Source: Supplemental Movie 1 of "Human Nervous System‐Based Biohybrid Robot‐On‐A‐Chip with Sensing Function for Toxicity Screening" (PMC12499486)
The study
The authors join human iPSC-derived tissues on a 3D printed chip: an eye assembloid (retinal organoids on a thalamic organoid wrapped in gold nanomesh), a cerebral organoid, a motor neuron spheroid and a muscle bundle. Light is applied to the eye assembloid and the muscle bundle is watched.

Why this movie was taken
To record the muscle bundle under a microscope in different conditions. Printed captions name the condition: the first frame reads "without light stimulation", the last "Hydroxychloroquine (100 µM) treatment". Hydroxychloroquine is a drug known to be toxic to photoreceptors. The view appears to be transmitted light, with no fluorescent marker described. The paper mentions 30 s recordings before and after light; the timing of this file, its playback speed and scale are not given.

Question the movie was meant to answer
Does the muscle bundle move, and does its movement differ between the labelled conditions?

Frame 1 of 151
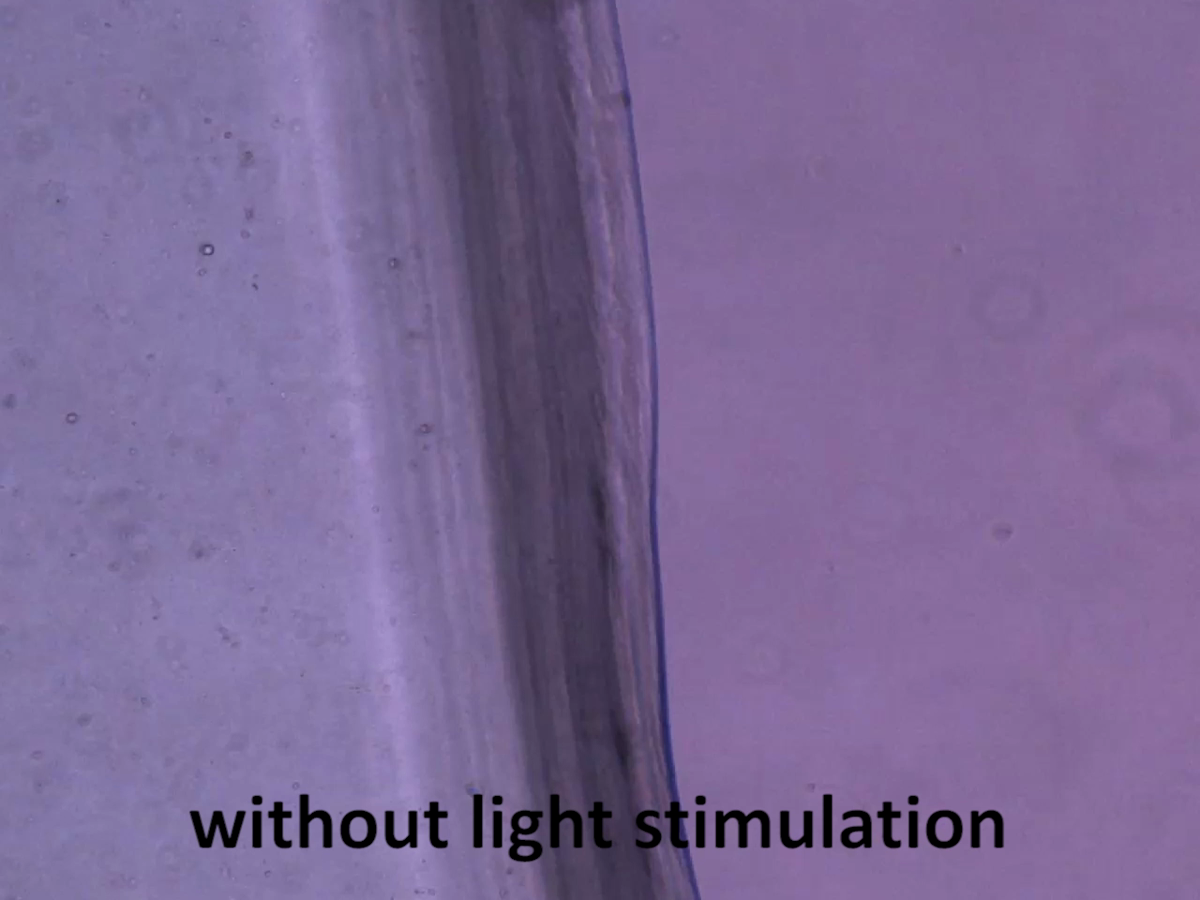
The muscle bundle filmed here is the output end of a chain of human iPSC-derived tissues; the eye, cerebral and motor neuron tissues lie out of view. In the intended circuit, photoreceptors in the retinal organoids absorb light, and the signal passes through thalamic and cerebral neurons to the motor neuron spheroid. By analogy with native neuromuscular junctions, motor axons would then release acetylcholine, depolarise the muscle fibres, and trigger calcium release and actomyosin shortening. Contraction thus reports whether the whole chain conducts. Hydroxychloroquine, toxic to photoreceptors, should weaken the light response at its source, although a direct effect on neurons or muscle could also reduce movement.

At this unlit baseline, the muscle tissue has compacted into a dense cord, with fine striations running along its length. These suggest fibres and matrix aligned along the axis of tension, probably because cells pulled on a gel anchored at its ends; alignment lets their forces add up. The core transmits least light, probably where tissue is thickest, while a paler fibrous layer lies along one smooth, sharp margin. Sarcomeres are not resolved, so contractile maturity cannot be judged. Nor can one frame show whether the bundle is quiet or twitching spontaneously, as cultured muscle often does.

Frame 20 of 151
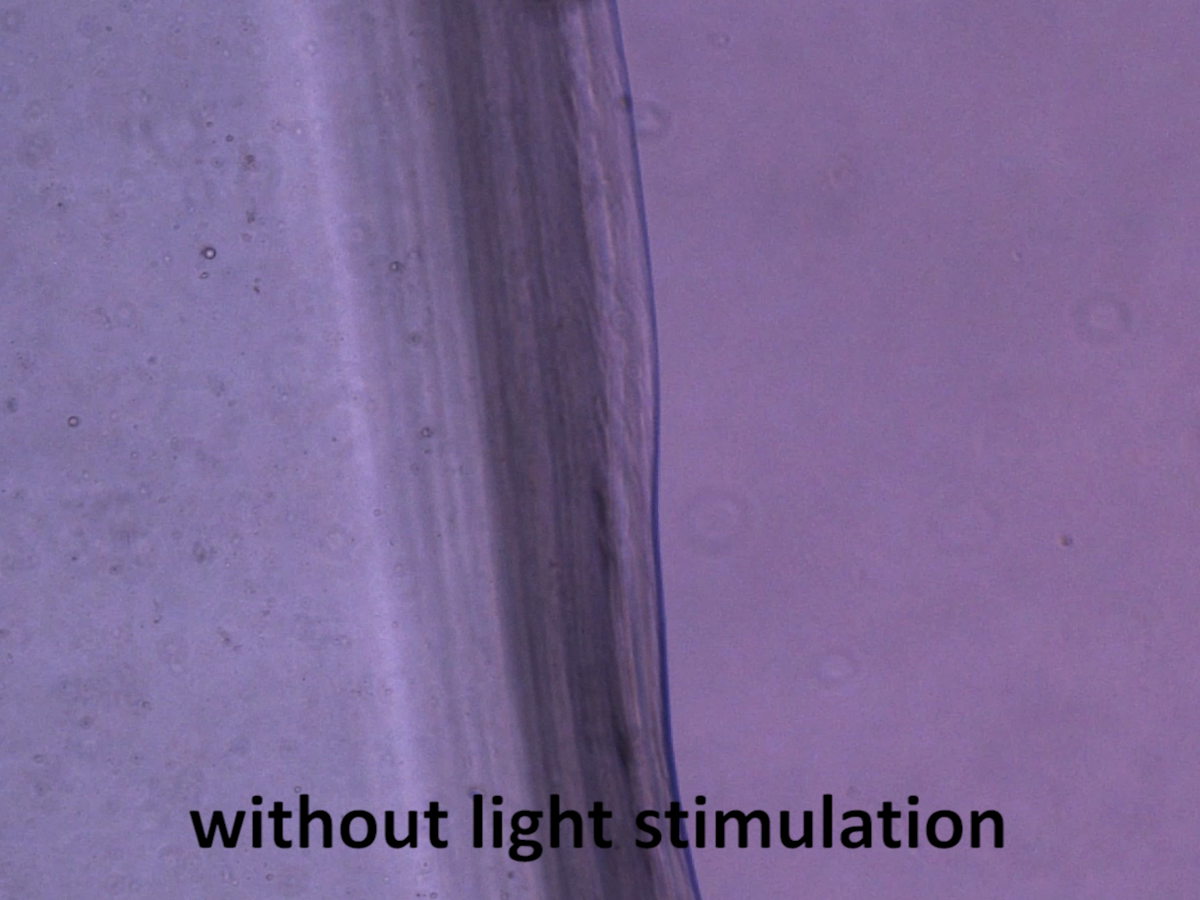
The muscle bundle stays at rest while the eye assembloid gets no light stimulus. Its margin keeps the same curve and its striations keep their spacing, with no shortening, bulging or sideways pull. Late in this stretch the bundle makes one abrupt step, about 3% of its dense core's width, and stays there instead of returning as a twitch would. Specks beside it step by the same distance, and particles floating beyond the far margin jog with it, so the whole preparation or view probably moved rather than the fibres contracting. Apart from that jog, those particles drift away from the bundle, probably carried by slow flow.

The resting muscle therefore gives a low baseline against which a light-driven twitch could stand out. Probably neither spontaneous motor neuron firing nor the muscle's own excitability is bringing enough fibres to threshold together to move the cord. Stillness does not prove the circuit is silent, since subthreshold activity or a few twitching fibres could be hidden within the thick tissue.

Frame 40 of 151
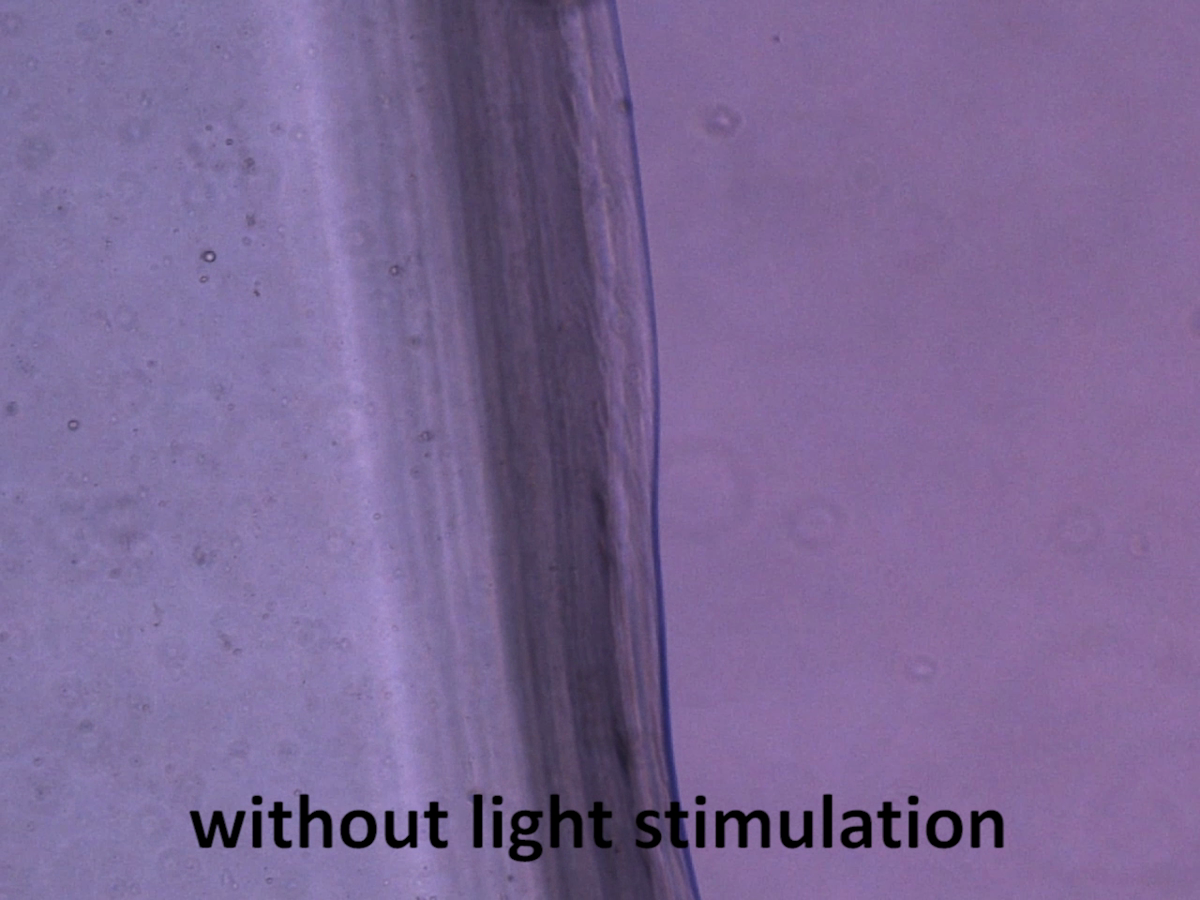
The muscle bundle remains at rest without light stimulation. Its margin keeps the same curve, and the striations and dark creases in its outer layer stay in register, with no shortening or thickening along the visible stretch. Just before the end, the bundle steps again along its axis by about 3% of its core's width, with a brief sideways jog that reverses at once; the axial step remains. The specks beside and over the tissue step with it by nearly the same amount, which is too uniform to read as contraction.

The medium beside the margin offers a second check: its particles drift away as before but jog at the moment of this step and end up displaced by a similar distance. Muscle shortening would be unlikely to carry free particles so far and leave them there, so a shift of the whole view is the likelier cause, and the case for a quiet baseline stands. Any passive tension in the cord appears steady, and motor neuron input, if present, is probably too weak or too poorly synchronised to recruit enough fibres. Stillness alone cannot show whether the muscle is excitable or innervated; that needs a response under light.

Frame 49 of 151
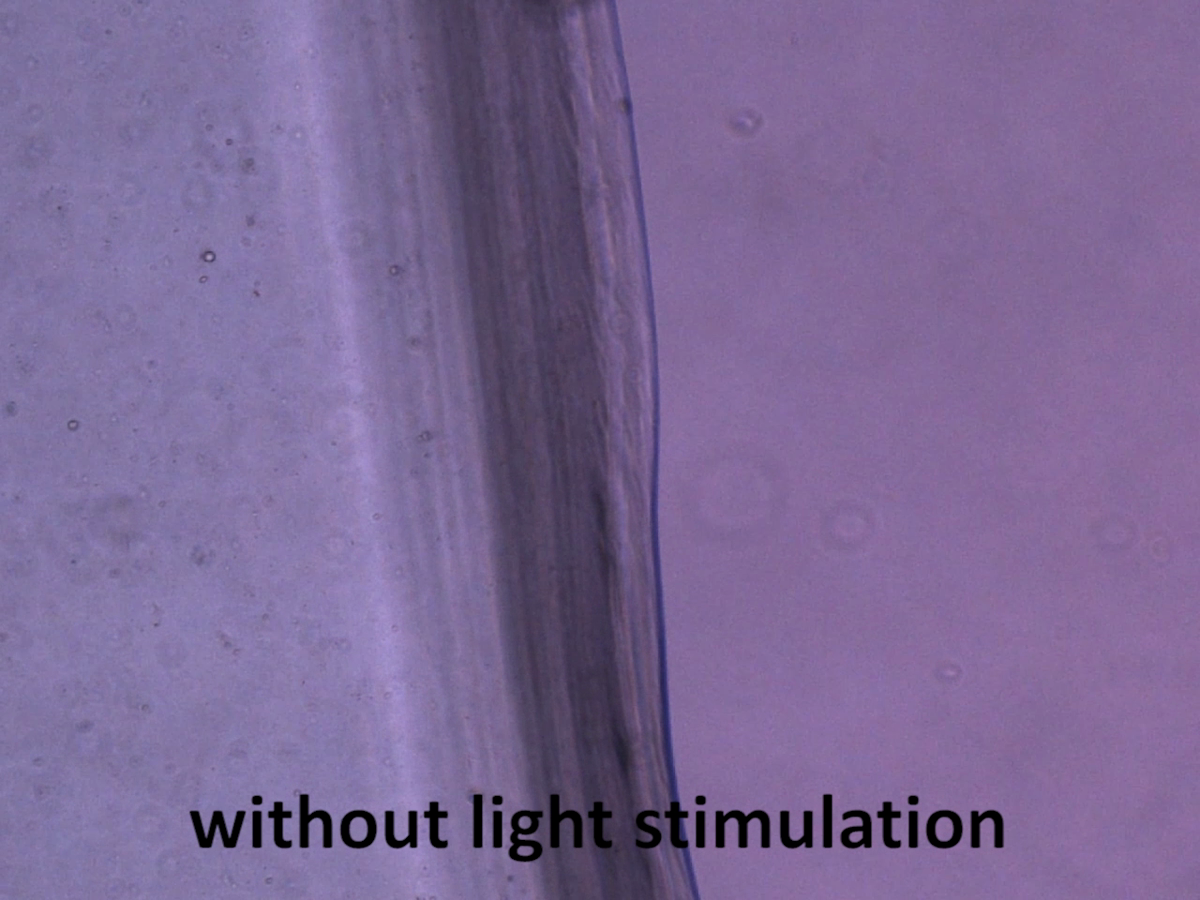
The muscle bundle stays mechanically quiet without light, and this closely sampled stretch makes a missed slow or sustained contraction less likely. The margin, the creases in the outer fibrous layer and the specks lying over the tissue all hold their places, so even the slight shared displacement noted earlier is essentially absent. If fibres were shortening together, these landmarks should slide along the cord or the margin should pull sideways.

Only the medium beyond the margin moves, its particles still drifting away from the bundle, some a little faster than others, probably because they float at different depths in a slow flow. Specks on the opposite side stay fixed, probably because they are stuck to a surface. The tissue resists this weak flow without visible bending, consistent with a cord held taut between anchors. Its calcium and electrical state remain unseen, so this shows an absence of collective contraction, not an absence of activity.

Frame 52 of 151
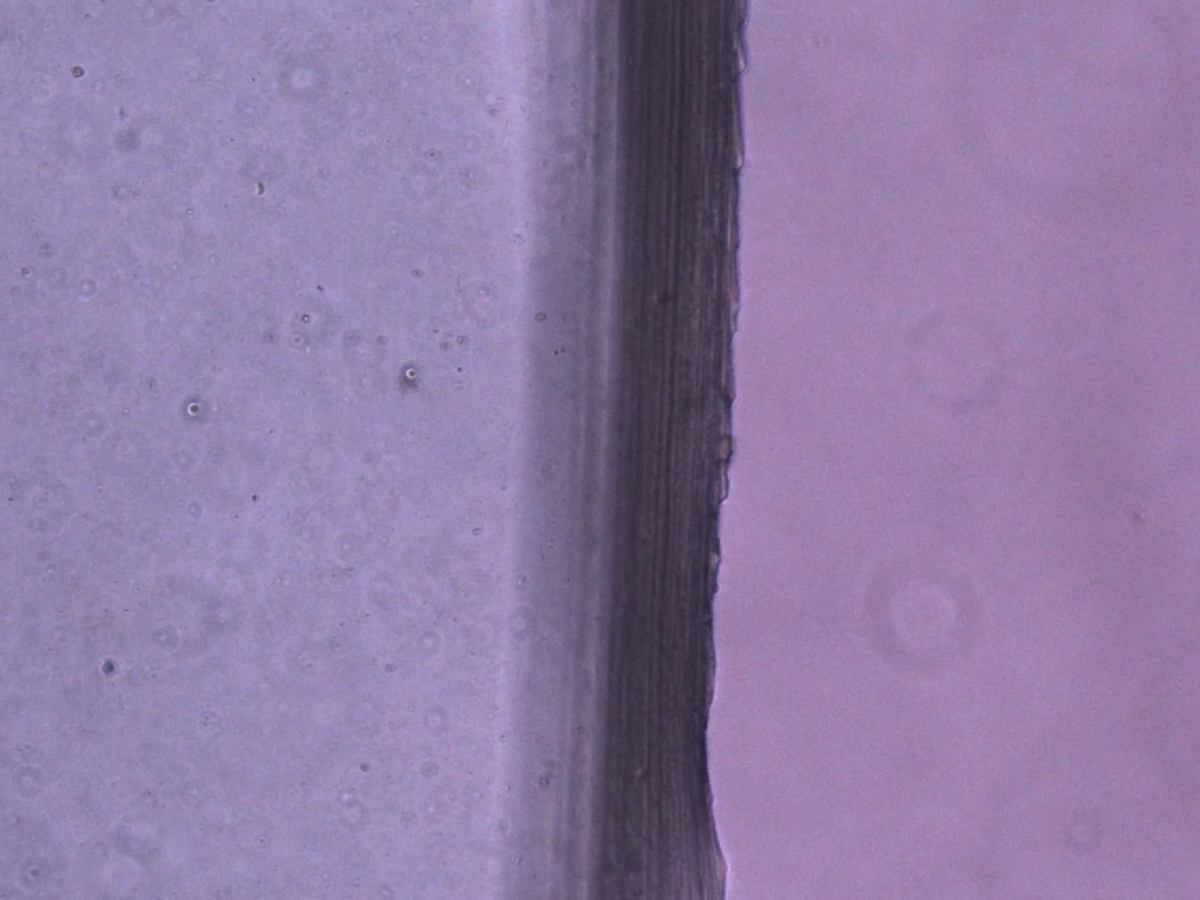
The muscle now in view is a different bundle or another stretch of the same one, because the recording cuts here; its new position and outline are not a contraction. The first stretch stayed still up to the cut, so its quiet unlit baseline stands. No caption names the new condition yet, so light cannot be assumed.

This muscle has packed into a straighter, darker band with fine parallel striations, which suggests well-aligned fibres that would pull along one axis. It lacks the broad, pale fibrous layer seen before, and its free margin is uneven, with small bumps that are probably surface cells or frayed matrix. Such differences could reflect uneven compaction, location or focal depth, and do not by themselves indicate drug damage. The bumps and striations do offer good landmarks for any twitch, but movement here must be judged against this stretch's own rest position, and one frame cannot show whether it is contracting.

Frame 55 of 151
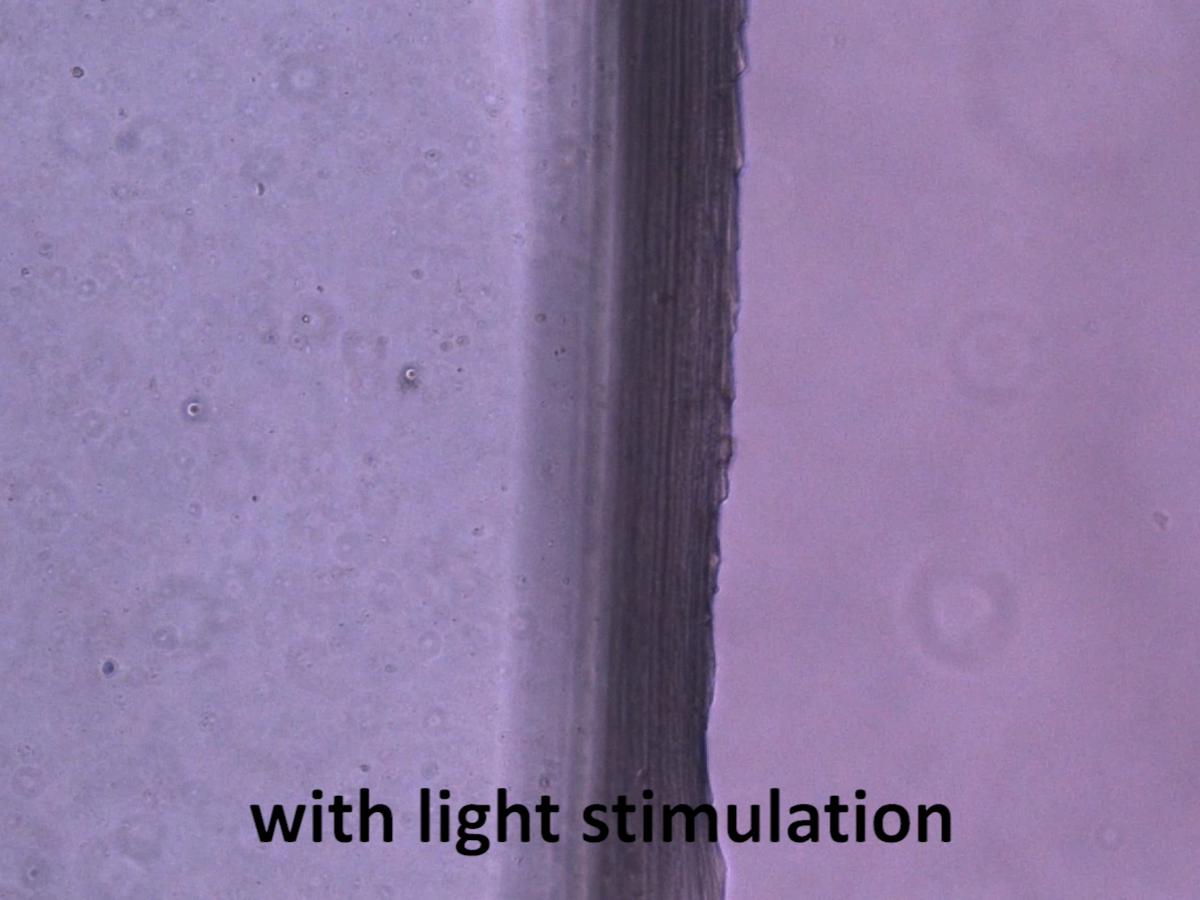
The muscle shows no clear contraction in these first moments of the light-stimulated clip, a condition the caption now names. The bumps on its free margin, the striations in the dense cord and the specks over it keep their places, so there is no visible shortening or sideways pull. Faint changes in the streaks of the soft-edged, out-of-focus flank are too slight to count as movement. Particles beyond the free margin drift steadily away at unequal rates, again probably carried by slow flow.

This is too short a stretch to call the circuit unresponsive. The caption names the condition but does not mark when light reached the eye assembloid, and any response must cross several synapses before motor neurons release acetylcholine. Photoreceptors could already be signalling without enough fibres being recruited to move the cord, or a twitch could have fallen between these moments. This stretch's present position serves as the reference for any later contraction.

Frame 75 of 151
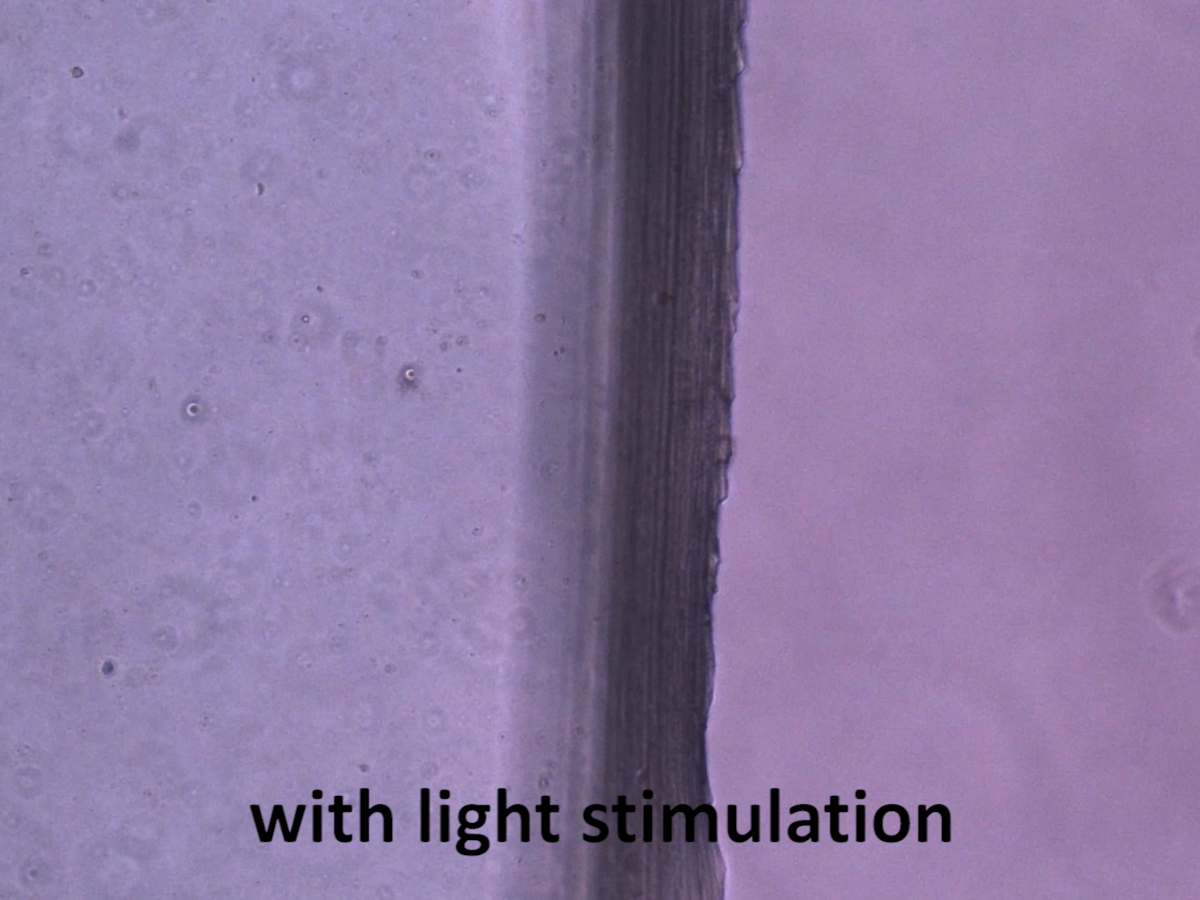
The muscle cord shows four brief, twitch-like displacements under light stimulation, spaced fairly evenly (frames 56, 61, 66 and 70). Each time its landmarks jump in the same direction, mainly along the fibre axis and slightly away from the free margin, by about 3–7% of the dense cord's width, and are back at rest by the next new image. A rapid, repeated return to one rest position would suit twitches, in which actomyosin shortens while calcium is high and relaxes as it is pumped back into the sarcoplasmic reticulum. Their unequal sizes could reflect different numbers of recruited fibres, or capture at different phases of a fast movement.

The difficulty is that specks beside the cord move with it, the whole sheet shifting and turning very slightly as one rigid piece, without measurable shortening or bulging of this stretch. Floating particles also hitch, advancing less than usual as the tissue shifts and more as it returns. Muscle pulling on a movable support could do this and drag nearby fluid, but so could repeated jolts to the chip or stage. No sustained contraction develops between the shifts. Displacements tied to marked light pulses, or movement of the cord relative to the specks, would strengthen the case for a circuit-driven response.

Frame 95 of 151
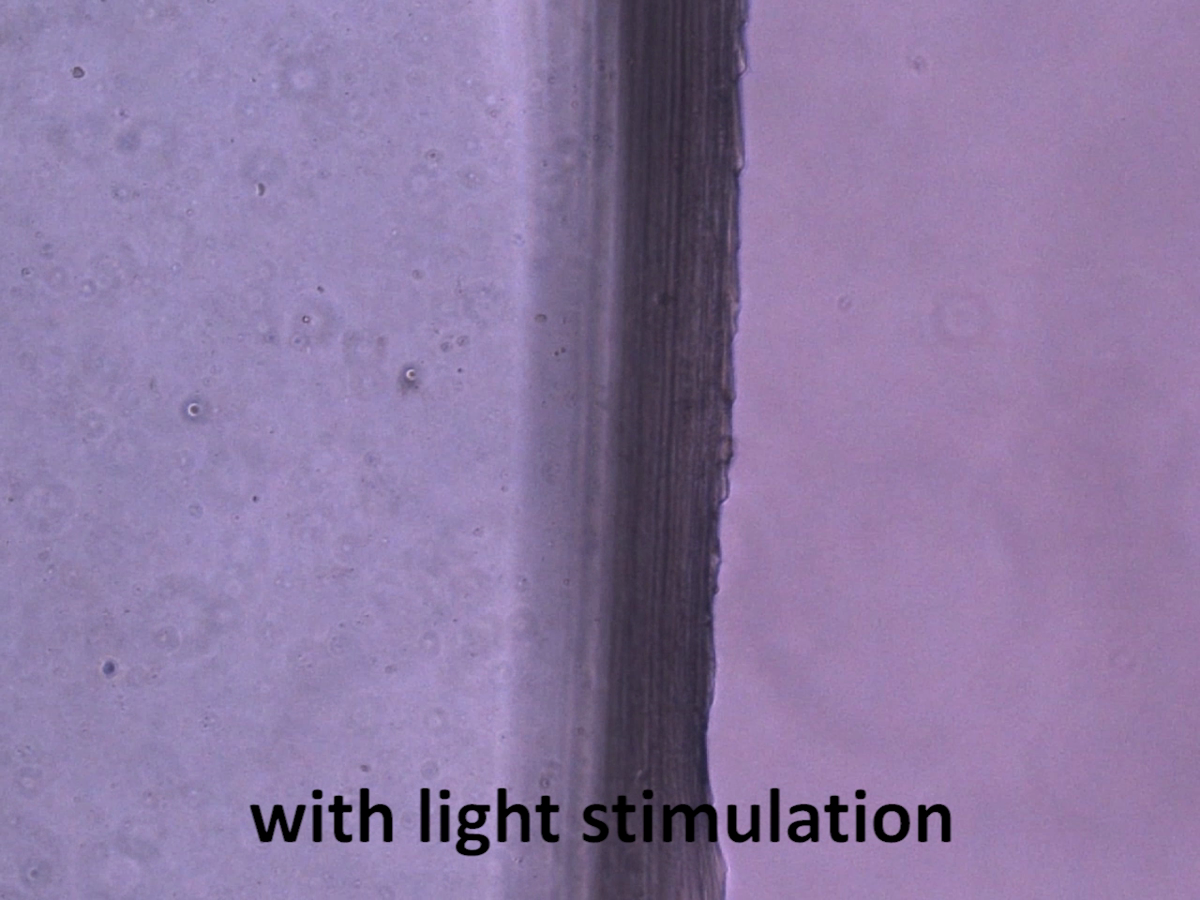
The muscle's brief displacement recurs as the light-stimulated clip continues: after a quiet pause longer than the earlier intervals, the cord shifts along its axis and slightly away from the free margin twice in close succession (frames 86 and 90). Each shift reverses at once, to the same rest position, and the first is about as large as the strongest seen before. Between them the bumps on the free margin and the striations hold their places, and no sustained contraction keeps the cord in a new position.

Repetition in one direction makes an isolated jolt unlikely and fits intermittent bursts of motor neuron input, or spontaneous muscle excitation, each releasing calcium and shortening fibres somewhere along the cord. However, the specks beside the cord again move with it as one piece, and the nearby floating particles lurch forward as it returns, so repeated disturbance of the chip or stage would look similar. The irregular spacing could mean that signals through the synaptic chain bring motor neurons to threshold only at times. With the timing of light unmarked, the drive cannot yet be assigned to the eye assembloid or to any other tissue.

